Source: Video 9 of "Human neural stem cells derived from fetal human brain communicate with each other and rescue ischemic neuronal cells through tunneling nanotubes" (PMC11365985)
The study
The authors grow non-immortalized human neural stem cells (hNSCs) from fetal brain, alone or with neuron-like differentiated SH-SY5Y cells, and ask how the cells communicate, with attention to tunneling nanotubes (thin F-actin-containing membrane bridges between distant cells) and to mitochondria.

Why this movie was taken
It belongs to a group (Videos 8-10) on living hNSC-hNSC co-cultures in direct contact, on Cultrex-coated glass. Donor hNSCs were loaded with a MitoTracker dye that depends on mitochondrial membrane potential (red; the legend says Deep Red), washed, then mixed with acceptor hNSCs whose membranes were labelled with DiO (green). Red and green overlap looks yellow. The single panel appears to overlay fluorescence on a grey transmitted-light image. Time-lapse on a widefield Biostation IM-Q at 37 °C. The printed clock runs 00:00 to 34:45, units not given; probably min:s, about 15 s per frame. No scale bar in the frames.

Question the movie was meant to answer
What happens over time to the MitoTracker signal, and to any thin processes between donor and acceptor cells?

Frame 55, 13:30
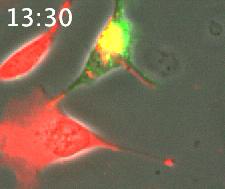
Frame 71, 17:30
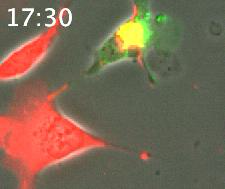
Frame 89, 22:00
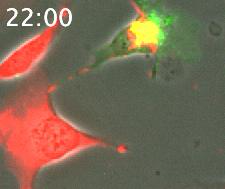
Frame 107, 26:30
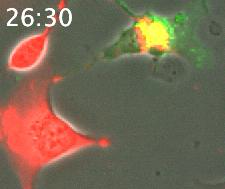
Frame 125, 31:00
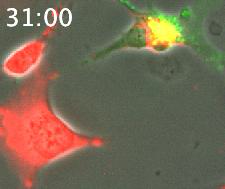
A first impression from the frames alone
MitoTracker-positive material splits into discrete packets and advances toward the acceptor while the acceptor's tip stays put. Seen: signal in the donor's stub lengthens near 19:00 and parts near 20:45. A compact piece stays at the donor base while beads sit farther along by 21:45-22:00, although the cone tip does not advance. Established: motors can carry mitochondria along thin processes, and tethers under tension can bead. Inference: this is the movie's best window for real axial transport. The beads could still be acceptor mitochondria in an acceptor-derived process, or swellings of a sliding membrane. The splitting itself is informative, because one population is retained at the donor base while another leaves.

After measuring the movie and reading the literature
Red beads split and travel along acceptor's thread
In one filmed event, a dye-marked rod on a thread between two human neural stem cells splits into beads that briefly outrun a dark knob on the thread, but they carry the receiving cell's membrane dye with them and the thread already held red material, so neither motor-driven transport nor a hand-over by the donor is shown.

What could not be tested, or went against the reading, comes first. This is one event on one thread. Donor origin, organelle identity, fission and motors are untestable in these files. The reader's own refuter, membrane dye moving with the packets, is at least partly met: both beads carry local DiO excess (4.5±0.9 and 4.9±0.7; random positions -0.2), and the trailing bead's green peak lies within 1 px in 15 of 16 frames. Bleed does not explain it: a donor-only blob with three or more times the red gives green +3.4, against +13 to +18 at the beads, thread included. The lead bead's green peak was less well aligned.

The observation itself stands. Around frames 82-88 red leaves the base and middle and brightens distally; from frame 86 there are a retained base bead and two travelling beads.

Videos 8, 9 and 10 are one recording in fluorescence, overlay and phase, so the phase-dark knob on the thread can serve as a second mark. In frames 83-90 the beads move 1.75-2.0 px/frame and the knob 0.41; from frame 92 all move at 0.7-0.8. An automatic re-track agrees in 6 of 6 settings, with a smaller ratio of about 2.5-4. The thread therefore does not slide as a single piece, but a moving DiO-positive swelling containing red material fits as well as cargo inside a still tube. The knob may also be mobile. The cone is not stationary: its edge moves toward the donor to about frame 86, then withdraws from about 88, after the beads have begun to run. Before the split, most of the lengthening is base movement.

Origin is also weaker than the donor-to-acceptor reading needs. Red lay in this acceptor-connected, DiO-positive thread from frame 1, and in frames 27-30 a red rod was apart from the donor body. From frame 32 it abuts donor red and cannot be followed separately, so identity with the later stub is inferred and re-supply from the donor is not excluded.

Fig. 5A prints this recording and marks the advancing spot; 5E's Transwell control is clean but conditioned medium gives about 20%, and contact-dependent dye transfer is untested. MitoTracker Deep Red can move without mitochondria. Saltatory, bidirectional movement in nanotubes is known. What remains new is a single split with one part retained.

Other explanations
1) Membrane sliding, or migration of DiO-positive swellings that carry the red. For: DiO excess rides with the beads, tightly for the trailing one (15 of 16 frames within 1 px), the first reader's stated refuter. Against: the knob on the same thread moves 2.5-5 times slower, so the thread does not slide as one piece; DiO may also sit in internal membranes after 24 h (established knowledge, not tested). About 35% for the first run; dominant after frame 92.
2) Stretch-driven tearing or pearling. For: base recoils 5.6 px as the lead advances and the cone edge pulls back from frame 88. Against: beads appear at frame 86, before the cone retreats. About 35% contribution; not separable from fission.
3) Fresh export of donor mitochondria (authors' reading). For: base loses red as distal gains; re-entry of material from the donor after frame 32 cannot be excluded. Against: red in the acceptor thread from frame 1, rod detached in frames 27-30, acceptor already strongly red. About 25%.
4) Acceptor mitochondria stained by leaked MitoTracker. For: red filaments in other acceptor processes; Deep Red can move without mitochondria. Against: Fig. 5E shows no Transwell signal and roughly 20% in conditioned medium against over 95% in contact, though that does not test contact-dependent dye transfer and the non-zero conditioned-medium value favours some non-contact signal. About 40%; not distinguishable from earlier mitochondrial transfer. (3, 4 concern origin; 1, 2 concern motion, so percentages do not sum.)
5) Artefact of focus or compression: under 5%.

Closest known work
NEAREST: PMC11011538 (opened): saltatory, bidirectional mitochondrial movement in B-lymphoma nanotubes, about 28 nm/s, with motor inhibitors. Same start-stop movement; passages read mention no cargo dividing in the tube. LEFT AS NEW HERE: only one unreplicated event of red material dividing in a thread, one part staying at the donor contact, plus the observation that DiO travels with the beads.
PMC5833423 (opened): saltatory mitochondria in nanotubes, mean 17.5, maximum 256 nm/s, microtubule/KIF5B dependent; protein label and motor tests absent here.
PMC11365985 (source, opened): same recording, reported as donor-to-acceptor transport.
PMC13030966 (opened): MitoTracker including Deep Red transfers without mitochondria.
PMC10917768 (abstract only): dye as unreliable transfer surrogate.
PMC10998583 (abstract only): tensile force drives mitochondrial fission, not in nanotubes.
PMC10598779 (abstract only): mitochondrial dynamics in glioblastoma TNTs.

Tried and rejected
Overlay green as a fiducial: colour too coarse; repeated in Video 8 with bleed controls, where it went against simple cargo transport. First overlay dark-spot fits (0.74 against 1.12 px/frame in x) mixed two phases and leaked colour; they show a smaller difference than the phase-only measure. Template tracking of cone patches gave differing motions by location. First cone thresholding jumped between objects; replaced by the phase edge at three thresholds, of which the strictest (60) failed in frames 82, 86, 88 and later ones. Corner drift registration failed on blank background. Following the rod from frames 32 to 60 could not separate it from donor red. Single constant speed over the window rejected.

